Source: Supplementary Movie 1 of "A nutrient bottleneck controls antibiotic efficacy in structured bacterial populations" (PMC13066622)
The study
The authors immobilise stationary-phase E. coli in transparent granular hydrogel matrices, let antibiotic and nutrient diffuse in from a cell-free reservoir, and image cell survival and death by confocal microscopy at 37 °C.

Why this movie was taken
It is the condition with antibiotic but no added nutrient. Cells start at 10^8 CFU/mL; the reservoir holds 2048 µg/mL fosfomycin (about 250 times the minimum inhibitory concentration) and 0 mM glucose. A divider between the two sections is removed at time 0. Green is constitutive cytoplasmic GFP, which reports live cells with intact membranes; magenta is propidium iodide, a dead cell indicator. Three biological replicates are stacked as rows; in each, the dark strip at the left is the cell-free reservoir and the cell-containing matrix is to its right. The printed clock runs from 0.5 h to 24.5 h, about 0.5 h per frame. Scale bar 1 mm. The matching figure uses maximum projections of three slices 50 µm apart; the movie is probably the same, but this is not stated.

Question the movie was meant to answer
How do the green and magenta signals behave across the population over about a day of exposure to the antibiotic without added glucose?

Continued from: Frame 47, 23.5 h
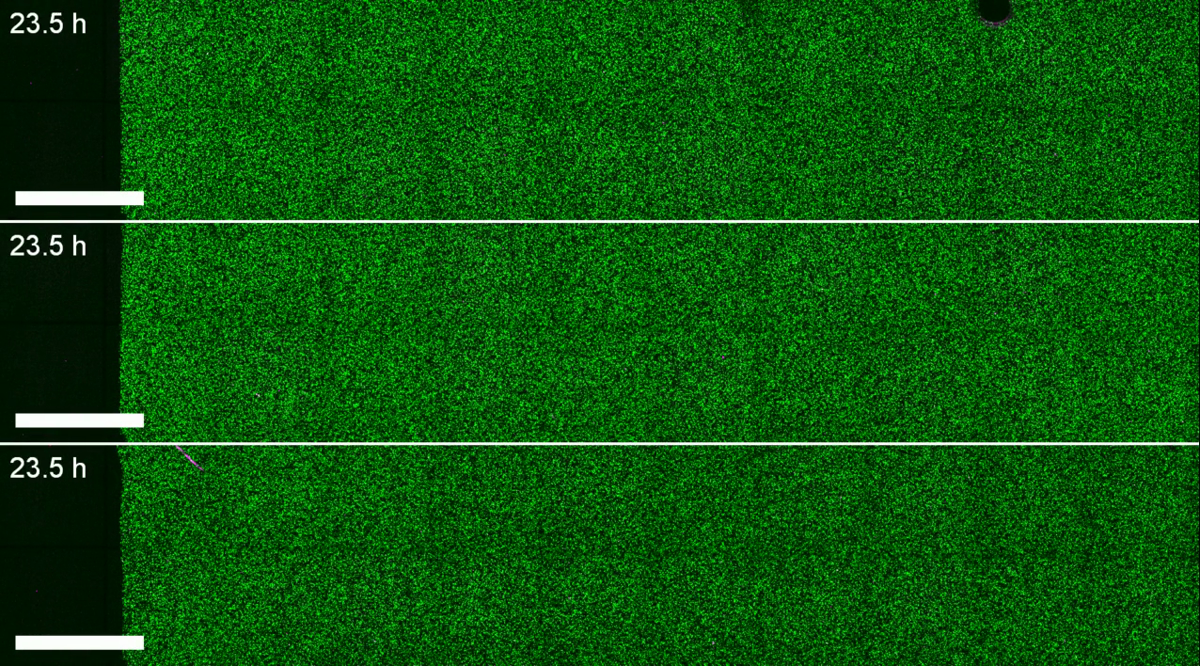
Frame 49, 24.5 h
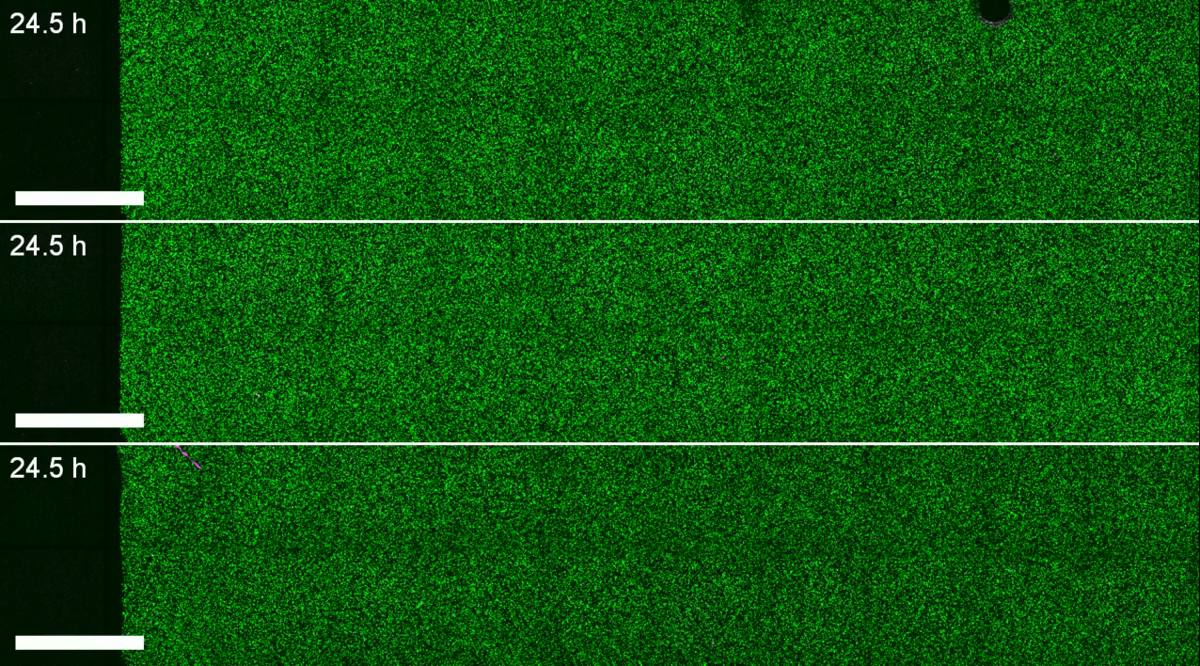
The starved population shows no lysis or growth over this last hour. In all three replicates, cells keep their GFP from the reservoir edge to the far end, with no propidium iodide-positive zone and no expanding clusters. The third replicate dims by several percent at all depths without propidium iodide gain, while its fine GFP pattern changes everywhere at once, so the imaged slices have probably shifted.

Scattered deaths can now be bounded roughly. At 10^8 cells/mL, neighbours sit about 20 µm apart, more than the roughly 8 µm the image resolves, so many cells appear separately. If one percent had lysed and stayed stained, each replicate should show on the order of a hundred or more specks. The replicates show about 45, 30 and fewer than 10, some of them present since 0.5 h. Weak staining, or DNA lost from burst cells, could still hide some deaths. The reservoir adds independent support: it has gained no GFP, although widespread lysis would have released GFP able to diffuse into it.

Over a day, then, this fosfomycin excess without glucose leaves nearly all cells physically intact, at every depth. Little wall growth remains the likeliest protection, with poor drug uptake a possible contributor. Whether these cells could regrow is untested.

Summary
Fosfomycin is known to block MurA and so stop supply of new wall precursors. It kills when a growing cell keeps expanding and remodelling its wall until turgor bursts the membrane. In this movie, trapped stationary-phase E. coli face a large excess of the drug without added glucose, and nearly all of them stay physically intact. At 0.5 h, cells retain GFP from the reservoir edge to the far end. They still do at 6.5, 11.5, 20.5 and 24.5 h in all three replicates, with no front of propidium iodide-positive cells, no expanding microcolonies and no GFP released into the reservoir.

Simple diffusion should have carried inhibitory drug through the full depth within a few hours, though drug was not imaged. Starved cells probably expand their wall too little for MurA inhibition to be lethal, so their old peptidoglycan keeps bearing turgor. Poor drug uptake could also contribute. The obvious local changes are probably gas bubbles displacing matrix; the one at the third replicate's edge grows for about 2.5 h, shrinks from about 7 h and is gone by about 22 h, with no death nearby.

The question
GFP stays high along the whole depth for the whole day and slowly rises, most beside the reservoir, while propidium iodide stays limited to a few tens of scattered specks per replicate and a probable fibre. The movie answers this descriptive question clearly: compare 0.5 h with 24.5 h, with 6.5, 11.5 and 20.5 h showing no transient wave between. The third replicate's dimming comes and goes without propidium iodide gain, while its fine pattern changes everywhere, so it is probably optical.

This movie alone cannot show that missing glucose is the cause. The paper's matching movie with the same drug and 0.22 mM glucose does show a difference: propidium iodide rises at the edge by 1.5 h and a death front moves 4 to 6 mm by 24.5 h. With 2.2 mM glucose, nearly the full imaged depth is stained by about 8.5 h, so drug can cross the matrix. Together they make the lack of glucose the likely protection, but they do not show whether drug entered the starved cells. Intact membranes do not prove regrowth capacity, and rare unstained deaths could be missed.

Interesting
First, GFP grows brighter near the reservoir relative to the deepest cells in every replicate, from ratios of about 1.03, 1.04 and 0.91 at 0.5 h to 1.20, 1.16 and 1.09 at 24.5 h. I am fairly sure of the trend, less of its cause: oxygen-dependent GFP maturation, residual protein synthesis, packing of the matrix edge or a tilt of the imaged slices could contribute. A drug-free, glucose-free control and an oxygen sensor would help.

Second, two propidium iodide specks in the second replicate, about 1 mm and nearly 5 mm deep, are present continuously from 0.5 to 24.5 h. If they are dead cells or clumps, they were probably dead before much drug arrived, and their remains last about a day. Confidence is low, since debris is possible. A drug-free control and DNA co-staining would help.

Third, edge and far-end cells look equally intact despite probably different cumulative exposure, so visible survival depends little on dose. The fine GFP pattern near the edge persists for hours at a time, arguing against hidden division and lysis over those stretches. It is largely lost over the whole day at all depths together, probably because the imaged slices drift, so it cannot track individuals for 24 h. Hidden damage could still vary with depth: wash out the drug, add glucose, and measure regrowth and lag by depth, alongside intracellular fosfomycin.

